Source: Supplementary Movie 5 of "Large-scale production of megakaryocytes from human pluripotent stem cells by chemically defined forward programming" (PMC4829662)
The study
The authors make megakaryocytes from human stem cells in culture, collect platelets from them, and test these against donor platelets in several function assays, including in living mice.

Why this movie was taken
It is the donor-platelet half of a pair; the companion movie uses culture-made platelets. Washed human donor platelets were labelled with Calcein-AM (green; marks live platelets with intact membranes) and injected through the carotid artery into a macrophage-depleted, immunodeficient NSG mouse (50 million per mouse). From 15 min after transfusion, vessel walls in the cremaster muscle (arteriole, per the figure legend) were injured with a laser. One view: intravital confocal fluorescence over bright field (grey). Mouse platelets carry no stated label. The printed clock runs from 3:09.953 to 5:10.016 (min:s), about 0.31 s per frame; playback is 5-fold. The time of injury on this clock is not stated. Scale bar 10 µm.

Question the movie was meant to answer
How do transfused human donor platelets behave at a laser-injured vessel wall, and do they take part in any clot there?

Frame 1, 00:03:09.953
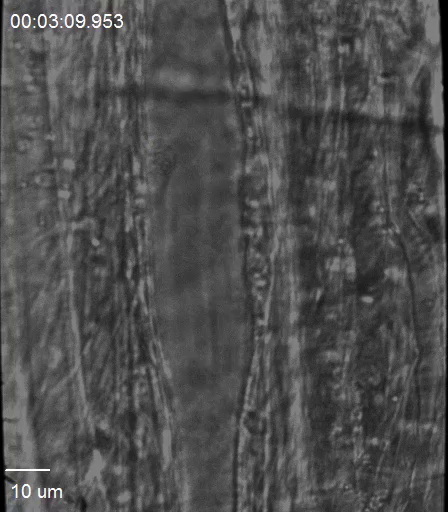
This is an arteriole in a living mouse's cremaster muscle: a blood-filled lumen about 20 µm wide, narrowing toward one end, lined by endothelium and wrapped in smooth muscle and connective tissue. Intact endothelium normally keeps platelets quiet by releasing nitric oxide and prostacyclin and by covering collagen. In other laser-injury studies, damaged endothelium and exposed matrix capture platelets through von Willebrand factor and collagen receptors. Tissue factor-driven thrombin then activates them, and αIIbβ3 integrin links them into a plug through fibrinogen. The experiment asks whether human donor platelets, circulating among many more mouse platelets, can join that response. Calcein marks only live donor cells, so an unlabelled clot would probably be mainly mouse platelets.

Blood is probably moving fast, because the lumen looks smooth and streaked along its axis, with no individual red cells resolved. No Calcein-bright platelet is evident in the lumen or on the wall, so no labelled donor cell is detectably held here at this instant. A faint curved boundary and a small grainy patch lie just inside one wall; these may be an early unlabelled thrombus or a swollen, injured wall, but one frame cannot decide. Because the injury time is unknown, this cannot be taken as an uninjured baseline.

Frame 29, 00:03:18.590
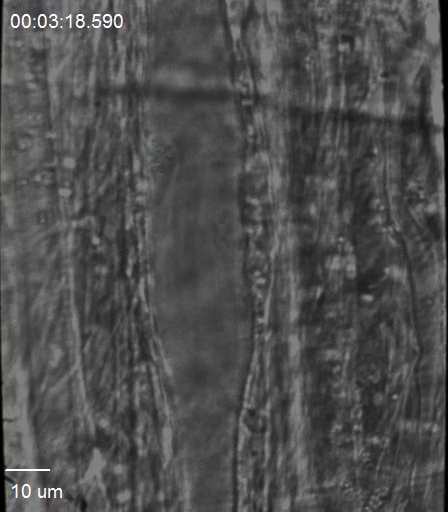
The arteriole wall is holding a small attached aggregate while blood keeps streaming past it. The grainy patch just inside one wall, about 6 µm across, stays in place for nearly nine seconds while the lumen beside it remains smeared by flow. That persistence makes a passing cell unlikely and favours adherent platelets, probably mostly unlabelled mouse cells, although a swollen or blebbing injured endothelial cell is not excluded. The patch does not clearly grow.

The faint boundary running from the patch along the wall behaves differently: it shifts and straightens from moment to moment. It is therefore probably not solid clot or raised wall, but the edge between the red-cell stream and a cell-poor wake or loose platelet tail sheltered by the patch. If so, flow would run from the patch toward the boundary's far end.

No distinct Calcein-bright cell has joined the patch, so donor platelet capture is not yet demonstrated. The wall and lumen diameter are otherwise unchanged, with no visible constriction or occlusion.

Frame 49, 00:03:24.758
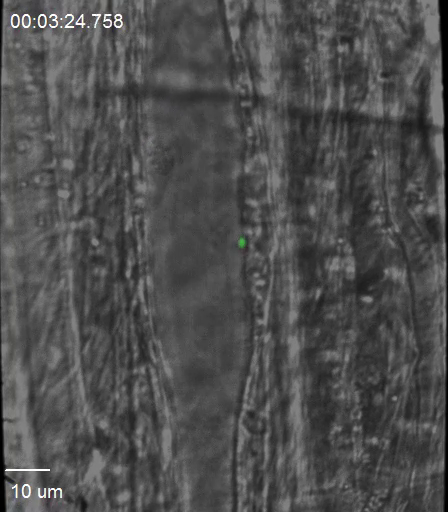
A live human donor platelet has now stopped at the arteriole wall. A Calcein-bright body about 2 µm long, the size of a single platelet, appears at about 3:23.2 on the wall opposite the unlabelled patch, some 18 µm farther along the vessel. It slides about 0.8 µm toward the narrow end within 0.6 s, beyond any tissue motion, then keeps its position for about a second while blood streams past. It has therefore braked and been held by adhesion, and the slide fits flow toward the narrow end. Another Calcein-positive body, in mid-lumen at 3:19.5–3:19.8, shifts about 2.4 µm the same way and is gone. That is far slower than free arteriolar blood, so it may have been touching the vessel roof or floor.

Red cells tend to push platelets toward the wall, where activated endothelium, exposed matrix or a few unlabelled mouse platelets could catch one. Species mismatch may matter: mouse GPIb cannot use the human von Willebrand factor A1 domain in flow [PMC12390928], and the reverse pair here probably also binds weakly, so collagen receptors or integrin αIIbβ3 may contribute more. Retained Calcein suggests an intact membrane.

Capture of one cell is not yet thrombus formation: no aggregate is visible around it, and the opposite patch has not clearly grown. Whether this is the laser site remains unknown.

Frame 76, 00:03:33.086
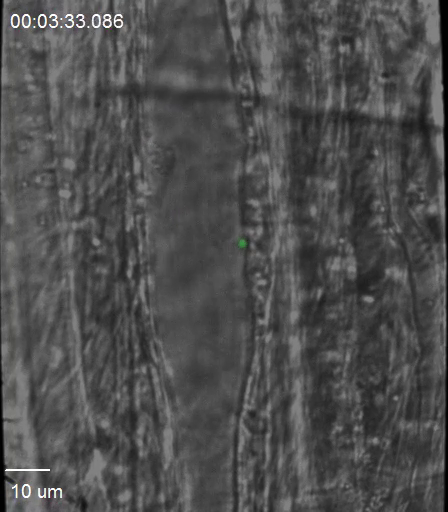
The donor platelet has made a firm attachment: it stays on the same spot of the arteriole wall for a further 8 s, with no net creep along the vessel despite the passing blood. This strengthens the earlier reading of arrest. In other work, GPIb bonds to von Willebrand factor break quickly and let platelets creep downstream, so a standstill this long probably depends on activated integrins, αIIbβ3 or α2β1, with or without GPVI signalling. The movie cannot identify the receptor.

The platelet keeps its Calcein, so its membrane has not grossly ruptured. Its outline varies between elongated and round without a steady trend, giving no evidence of spreading.

No second labelled platelet joins it, and no unlabelled mass builds around it, although one or two mouse platelets could go unnoticed. Local ADP, thromboxane or thrombin may be too dilute in this flow to recruit neighbours. The opposite patch persists without clear growth, and the lumen stays open.

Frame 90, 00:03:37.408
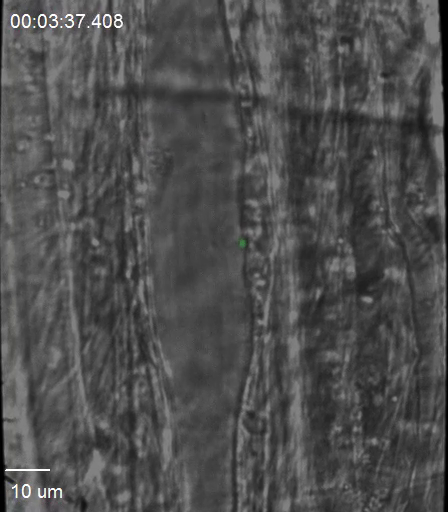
The donor platelet remains firmly held, now about 14 s after arrest, on the same point of the arteriole wall and still without a labelled partner. Its Calcein signal has fallen steadily, by more than a third since arrest. Bleaching, slow leakage or a gradual focus change could each do this, so it is not evidence of activation.

The wall itself is changing locally. Over the past 10–15 s the wall structures beside and just upstream of the platelet have altered in outline and contrast, whereas wall farther downstream and the opposite wall hardly change. Swelling injured endothelium or unlabelled platelets against the wall could produce this, and either would make the stretch more adhesive.

Donor cells are still reaching this vessel. Another Calcein-bright, platelet-sized body appears in the lumen near the wide end, about 53 µm from the attached cell, at 3:33.7 and is gone by the next frame, with no capture. At typical arteriolar speeds a platelet could cross this field between frames, so such sightings undercount the traffic.

Supply is therefore not zero, but adhesion is rare and local. A cell in the central stream seldom touches the wall, and the attached platelet has probably not built up enough ADP, thromboxane or thrombin nearby to catch others. The opposite unlabelled patch persists without clear growth, and the lumen stays open.

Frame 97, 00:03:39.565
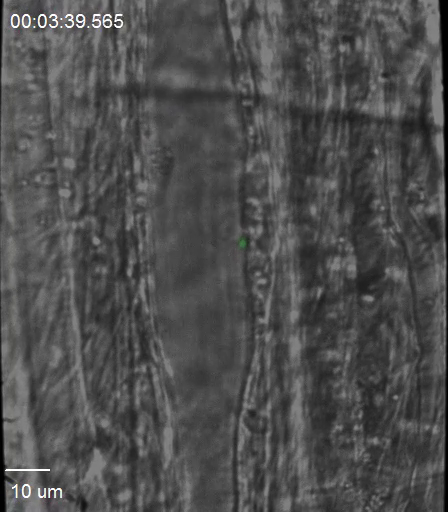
The arteriole wall still holds its single donor platelet, now about 16 s after arrest, with no labelled cell added. The platelet keeps its place in every frame while blood streams past, and its outline varies only slightly, so neither spreading nor detachment is evident. Its Calcein changes little within these two seconds but continues a slow decline, to about 60% of its level at arrest. A steady fall with no rebound fits bleaching under repeated imaging or slow dye leakage at least as well as a passing focus shift; abrupt rupture is unlikely.

The unlabelled patch on the opposite wall also persists. A dark, narrow edge trails from it along the wall and changes from frame to frame without lengthening steadily, which fits a flow wake or loose tail better than a growing clot.

No other labelled cell is seen in the lumen, but two seconds is too short to suggest that donor platelets have stopped arriving. Adhesion is stable here, but recruitment is not yet evident.

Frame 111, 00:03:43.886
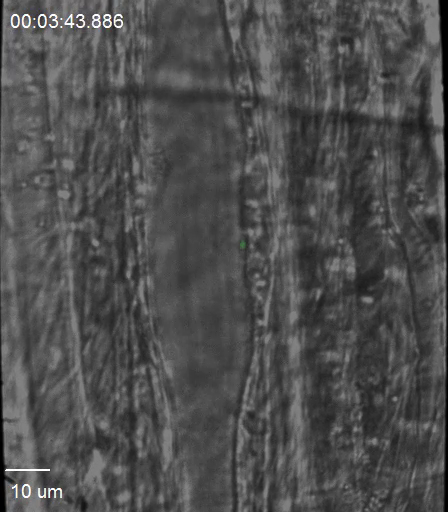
The arteriole wall still holds its live donor platelet about 20 s after arrest, but the cell is starting to give slightly. It shifts about 0.4 µm toward the narrow end during these 4 s while neighbouring wall structures stay put or move a trace the other way. Tissue motion therefore does not explain it: the platelet is creeping, tilting or stretching on its anchor in the flow direction guessed earlier, though fading signal makes its centre less certain.

Its Calcein falls by more than half in this interval, faster than before. Slow dye loss, a tilt out of the focal plane or bleaching are possible, and abrupt membrane rupture would probably have removed far more signal.

No second donor platelet attaches. A faint unlabelled density begins to show against the wall just downstream of the cell, in its lee, barely above the ordinary variation of the lumen. It could be the first arriving mouse platelets or a bulging endothelial cell, and at this stage neither is certain. The opposite unlabelled patch varies in distinctness without steady growth or loss, and the lumen stays open.

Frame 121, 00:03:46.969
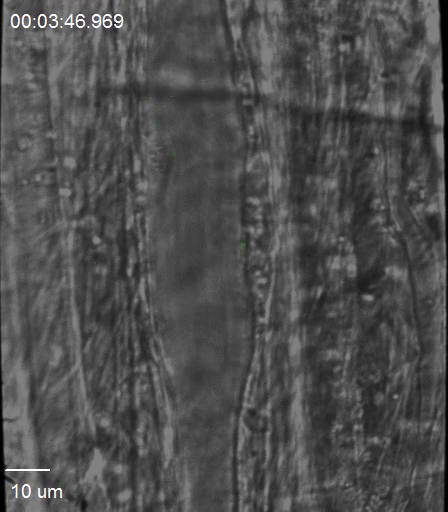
A donor platelet has now passed right beside the opposite unlabelled patch without being held there. At 3:46.35 a Calcein streak about 11 µm long slants away from the wall to the patch's lumen-facing edge, with a fainter stretch bending back along the wall beyond it. If one cell drew both parts, blood flow steered it around the patch. This supports a solid obstacle projecting into the lumen, probably a small mouse platelet plug or a swollen endothelial cell, with a sheltered wake behind it. By 3:46.97 only faint specks remain along that path, probably image residue, so capture is not shown. Close passage is evidently not enough: the contact was too brief or the patch's surface too weakly adhesive for bonds to form.

The platelet on the other wall stays attached, about 23 s after arrest, with no labelled neighbour. It is no longer quite alone, however: unlabelled material is becoming clearer against the wall a few micrometres downstream of it. Mouse platelets sheltering in its lee are the likeliest source, drawn perhaps by ADP and thromboxane carried downstream, although a swelling injured endothelial cell is not excluded.

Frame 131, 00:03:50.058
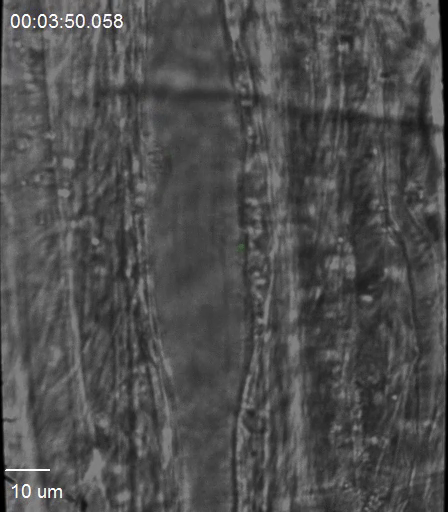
The opposite patch did not catch the donor platelet that swept past it: no labelled cell is held there, and any remaining speck along its edge is too faint and fixed to be a cell. The unlabelled patch itself persists, so the earlier encounter was a passage or a very brief contact rather than incorporation into a clot.

On the other wall, the donor platelet remains attached about 26 s after arrest. Its Calcein is steady through these 3 s but at only about a fifth of its level at arrest, with no recovery, so the earlier loss was lasting rather than a brief excursion out of focus.

The cell ends about 0.4 µm farther along the vessel, toward its narrowing end, with no matching net tissue motion. Added to its earlier shift, this is slow creep of roughly 0.05–0.1 µm per second, as adhesive bonds give and re-form or the cell stretches downstream; it has not detached. No second labelled platelet has joined it by 3:50.06, but the unlabelled material in its lee is still becoming more distinct, so the wall here is collecting or bulging something the label does not show.

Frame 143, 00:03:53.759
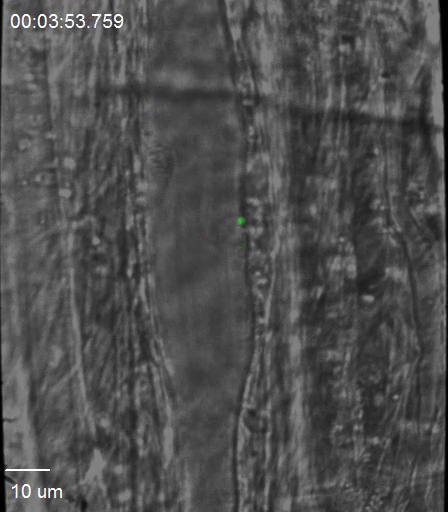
The arteriole wall has captured a second live human donor platelet. A bright, round, Calcein-positive body about 2 µm across appears at about 3:50.4, about 6 µm from the first on the same wall, and holds its place for 3 s. Both are visible together, so the first has not simply moved; any rolling before arrest was too brief to see.

If flow runs toward the narrowing end, as the first cell's creep suggests, the newcomer is upstream, and ADP or thromboxane from the first would be swept away from it. A shared stretch of activated endothelium or exposed matrix, probably with von Willebrand factor, is then the likelier cause. The local wall here has been changing since about the first arrest, which supports that reading.

Downstream of the first platelet, unlabelled material now forms a strip about 5 µm long and 2–3 µm thick against the wall. Mouse platelets are the likeliest source, so a small mixed deposit is probably forming in the first cell's lee.

The first platelet remains anchored about 30 s after arrest, with no further displacement in this interval. Its Calcein is now faint and patchy, about a tenth of its starting level; bleaching, slow leakage or a tilt out of focus would each fit. The lumen stays open.

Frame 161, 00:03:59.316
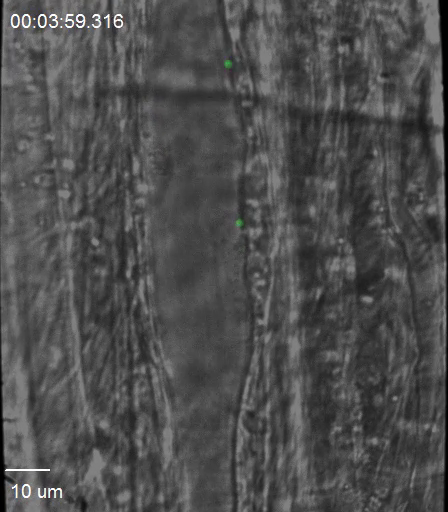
The second donor platelet has formed a lasting attachment, still on the same wall site about 9 s after arrest. Of its roughly half-micrometre shift toward the narrow end, about half is tissue motion; the rest is slight creep. Holding against flow this long again suggests activated integrins.

Two passing cells reveal the flow. At 3:56.9–3:57.2 a Calcein body about 6 µm lumenward of the second platelet moves about 2 µm toward the narrow end and is gone. At 3:59.0–3:59.3 a compact donor cell travels about 3 µm along the same wall, some 36 µm upstream of the second platelet. Near 10 µm per second it is far slower than free blood, so it is probably rolling or hopping on weak bonds. Both move toward the narrow end, supporting the flow direction guessed earlier.

The first platelet's Calcein is now barely detectable. Because its neighbour stays bright, a general loss of focus is unlikely; longer exposure to bleaching, a cell-specific tilt or slow dye leakage remain possible.

The unlabelled strip in the first platelet's lee persists along the wall, so a small deposit, probably of mouse platelets, already accompanies the donor cells. The opposite patch shows no clear growth.

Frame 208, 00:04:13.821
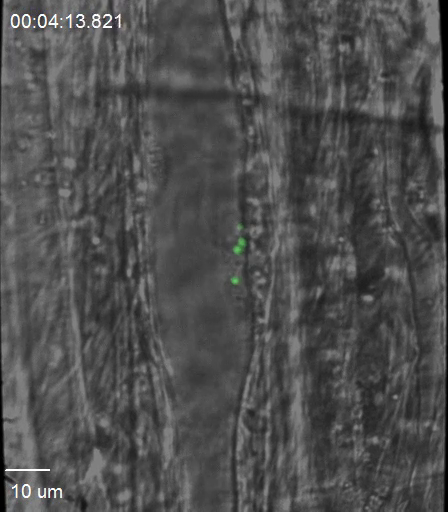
Donor platelets are now collecting on this stretch of wall and joining unlabelled material that was already there. A bright Calcein-positive cell is held near the first platelet's site by 4:00.9, only 1.5 s after the rolling cell was seen upstream, so it may be that cell arriving at about 25 µm per second. By 4:04.0 two touch there, and by 4:10.8 another is held about 7 µm beyond.

The touching pair shifts roughly 1 µm toward the narrow end and 1–1.5 µm toward the wall by about 4:09–4:11, then stays put, as if settling into firmer contacts. The newcomers first sit off the wall, and grainy unlabelled material already lies along the wall beyond the pair before the farthest cell lodges in it. Over the interval the grain spreads to roughly 5–6 µm from the wall. Mouse platelets probably form much of this support, making a mixed aggregate likely but unproven. ADP, thromboxane and αIIbβ3–fibrinogen bridges could drive it.

The second platelet creeps about 0.8 µm downstream, beyond tissue motion, and its Calcein falls by about half. The first is no longer distinguishable beneath the pair. The opposite patch shows no clear growth, and the lumen stays open.

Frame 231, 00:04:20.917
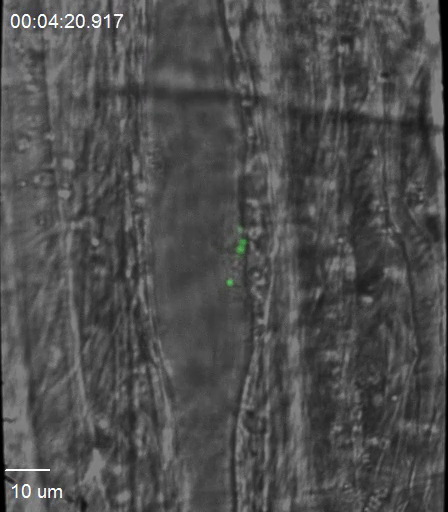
The small wall aggregate keeps its labelled cells but rearranges, and passing donor cells add none that stay. The farthest donor platelet holds its place until 4:17.5, then jumps about 1 µm into the lumen by 4:17.9. No labelled cell is seen touching it at that moment, so loosening of its own tethers, or a knock from an unlabelled or unseen cell, is likelier than a visible collision. At 4:18.4 a second Calcein-bright body lies about 4 µm away on its lumen side, with faint signal beyond, and is gone within a frame. At 4:19.1 another rests on the lumen side of the touching pair and is gone by 4:19.4. The outer cell then slips almost 1 µm toward the narrow end and settles, in the direction of flow. Replacement by a newcomer cannot be excluded, because identical labels hide exchange.

The pair stays against the wall while the outer cell moves away from it, which excludes simple tissue drift and suggests separate attachments. Faint grainy material persists between them, so unlabelled mouse platelets may bridge them and hold the outer cell off the wall; this remains unproven.

The earlier, dimmer platelet stays anchored, and the lumen remains open. Recruitment is therefore selective: touching the aggregate does not guarantee capture.

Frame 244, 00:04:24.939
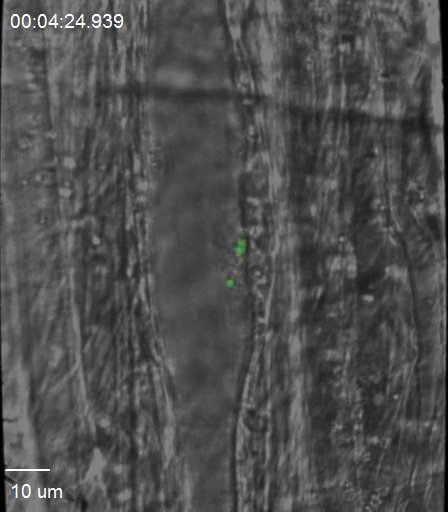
The aggregate is holding rather than growing: the touching donor pair and the outer cell stay anchored for these 4 s, and no new Calcein-bright platelet joins. The outer cell keeps its place about 8 µm beyond the pair, so its earlier outward shift was not the start of detachment. Grainy unlabelled material still lies between them, which fits mouse platelets tethering it but does not prove it. The pair looks slightly more merged, but the change is too small to show contraction.

The second platelet's Calcein has faded to a trace at its original site, about 34 s after arrest. The first faded after a similar stay, while the pair, held for about 20 s, remains bright. Dimming therefore seems to follow time on the wall. Bleaching would explain this simply; slow leakage from activated, possibly procoagulant platelets would look the same. Loss of label should not be read as loss of the cell.

The opposite patch is unchanged and the lumen stays open.

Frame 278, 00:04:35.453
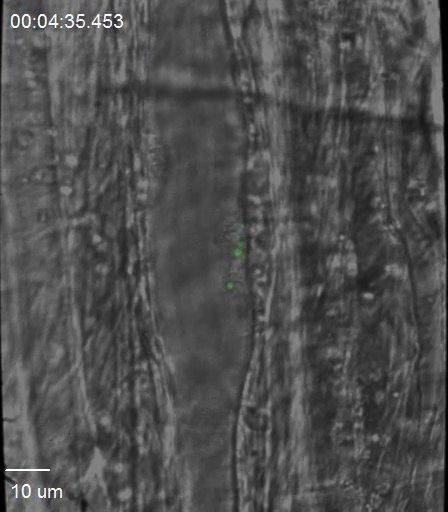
The aggregate lets one donor platelet skim over its surface without keeping it, while unlabelled material builds at its upstream end. At 4:25.2 a Calcein body touches the shoulder just upstream of the touching pair. It then slides around the lumen face, drawn as a streak, reaches the outer cell at 4:26.5 and disappears. Covering about 10 µm in 1.2 s, it moved far slower than blood, as if making brief bonds that never became firm. Its path traces the outline of a solid mass and runs toward the narrow end, again showing the flow direction.

Grainy material becomes clearer upstream of the pair, where it reaches about 6 µm from the wall, and remains almost continuous down to the outer cell. Mouse platelets are the likeliest source, perhaps with fibrin, although focus may exaggerate the gain.

The three held donor cells stay. The pair and outer cell creep roughly 1 µm toward the narrow end, while nearby wall moves slightly the other way. Shared displacement suggests that flow is dragging a linked, deformable mass, though uneven fading within the pair exaggerates its shift.

Calcein dims in the pair, more in its upper cell, and in the outer cell, again fitting fading with time on the wall, by bleaching or leakage. The opposite patch does not clearly grow, and the lumen remains open.

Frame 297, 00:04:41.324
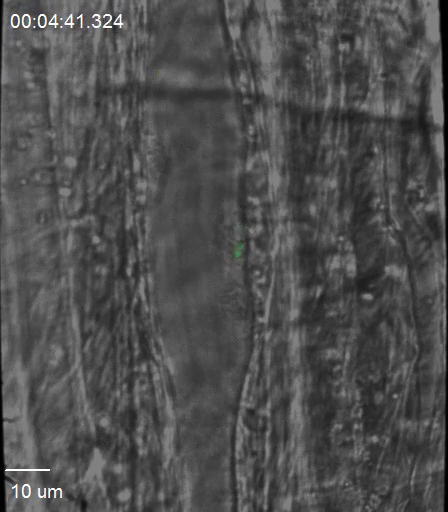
The aggregate is losing hold of its downstream end while the touching donor pair stays anchored. The outer cell creeps toward the narrow end: about 0.7 µm in the first 3 s, then about 1 µm in the next 1.5 s, angling toward the wall. Flow is probably stretching or breaking its tethers to the pair one after another.

Its Calcein fades as it moves and is essentially lost after 4:40.1. The pair beside it, attached longer, remains bright, so bleaching alone is unlikely; the cell may have turned or sunk out of focus, leaked its dye, or detached. Grainy unlabelled material gathers around and beyond its last position, and less remains between there and the pair. A loose outer portion, probably with mouse platelets, may therefore be slipping downstream, although no fragment is seen breaking away.

On the opposite side, a bright donor cell holds almost still beside the wall, about 19 µm upstream of the unlabelled patch, at 4:40.7–4:41.0 and is gone by 4:41.3. That is a brief tether without capture, so loose contact is not confined to the growing mass but lasting adhesion is.

The pair looks more merged, too slightly to prove tighter packing. The mass does not continue to grow, and the lumen stays open.

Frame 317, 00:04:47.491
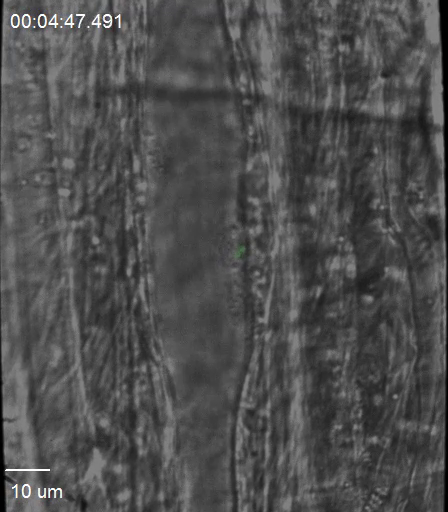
The anchored donor pair holds through another 6 s of flow while the looser material downstream remains unsettled. The two cells keep their place, now more than 40 s after capture, with at most a few tenths of a micrometre of movement toward the wall, too little to show contraction. Their Calcein dims gradually and the pair looks smaller; the faint trace just upstream, probably the second platelet, is also lost. Bleaching, slow leakage or a focus change would all fit, but sudden rupture is less likely.

The outer donor cell does not reappear. Grainy unlabelled material beyond the pair changes shape, looking rounded at about 4:44.4, roughly 12 µm downstream, then forming a thinner strip along the wall. Flow is probably reshaping loosely linked mouse platelets, though none is seen leaving.

No labelled platelet joins, so donor recruitment has paused while the firm attachment survives. The opposite patch persists and the lumen stays open.

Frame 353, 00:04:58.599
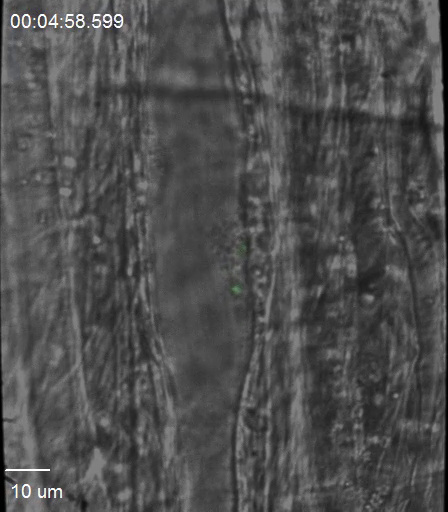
The aggregate is recruiting again: a live human donor platelet has joined its downstream part. A Calcein-bright body first appears at 4:51.2 on the mass's lumen side, about 4 µm beyond the anchored pair. By 4:51.8 one is held about 7–8 µm beyond the pair and closer to the wall; it slips about 1 µm farther over the next 3 s, then stays. If this is one cell, it skimmed over the aggregate and lodged in its sheltered lee, again fitting flow toward the narrow end. Arriving from the lumen makes a newcomer likelier than the lost outer cell returning. A second Calcein body touches the upstream shoulder at 4:51.8 and is gone by the next frame, so capture remains selective.

The newcomer sits at the edge of grainy unlabelled material, which now bulges to about 8 µm from the wall beside and just upstream of the pair, roughly 40% of the lumen width, while the loose strip downstream is less evident. Mouse platelets are probably accumulating and supporting it, perhaps through αIIbβ3–fibrinogen bridges. The pair keeps its place as its Calcein fades; the newcomer's brightness argues against general focus loss, leaving bleaching, leakage or a local tilt. The lumen stays open.

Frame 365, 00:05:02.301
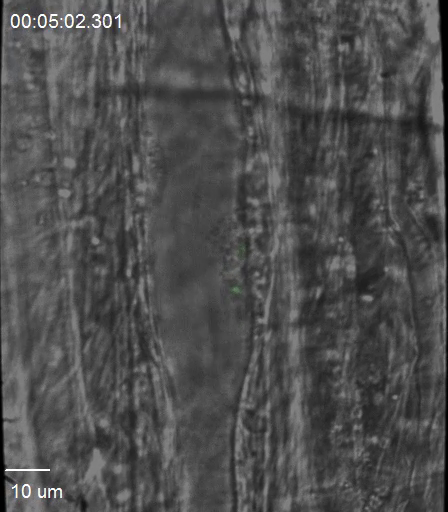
The aggregate is consolidating around its newest donor platelet rather than adding more labelled cells. That platelet stays about 9 µm beyond the anchored pair, now some 10 s after arrest, with no measurable creep. The earlier outer cell slipped away from nearly the same position, so this one probably has better support. Grainy unlabelled material fills the gap between the pair and the newcomer, ending just upstream of it and reaching about 5–6 µm into the lumen there; beside and upstream of the pair the mass already stands about 8–9 µm off the wall. Mouse platelets packed into this gap, perhaps with fibrin, would shelter the donor cell from flow and give its αIIbβ3 more fibrinogen-bearing partners. The overall reach and area of the mass hardly change in this interval, so consolidation is better supported than growth.

The pair keeps its place while its Calcein sinks toward a trace, continuing the loss of signal with time on the wall. The newcomer is dimming at a similar pace to the earlier second cell; bleaching and slow leakage remain inseparable. The lumen stays open.

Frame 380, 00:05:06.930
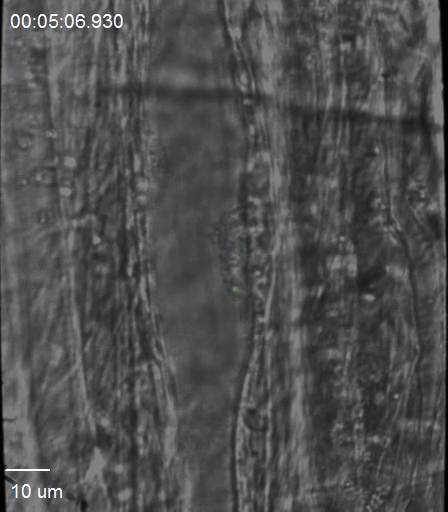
The aggregate keeps its size while its upstream shoulder loosens and re-forms in the flow. Beside and just upstream of the donor pair, the grainy edge still stands about 8 µm or a little more from the wall, roughly 40% of the visible lumen width, no farther than some 8 s earlier. Its outermost grain thins around 5:04.7 and is distinct again by 5:06.9, which fits loosely held cells, probably mouse platelets, exchanging or shifting at the surface, although focus could contribute.

A passing donor platelet supports a real obstacle here. At 5:02.9 a Calcein streak slants outward along the upstream shoulder. From 5:03.2 to 5:03.8 a compact body sits about 7–8 µm lumenward of the pair, at the mass's edge, moving only about 2.4 µm in 0.6 s toward the narrow end, and by 5:04.2 it is gone. At about 4 µm per second it is far slower than free blood, suggesting brief, reversible tethering before release.

The downstream donor platelet remains anchored about 15 s after arrest, somewhat dimmer. The pair persists as a trace, and the lumen stays open.

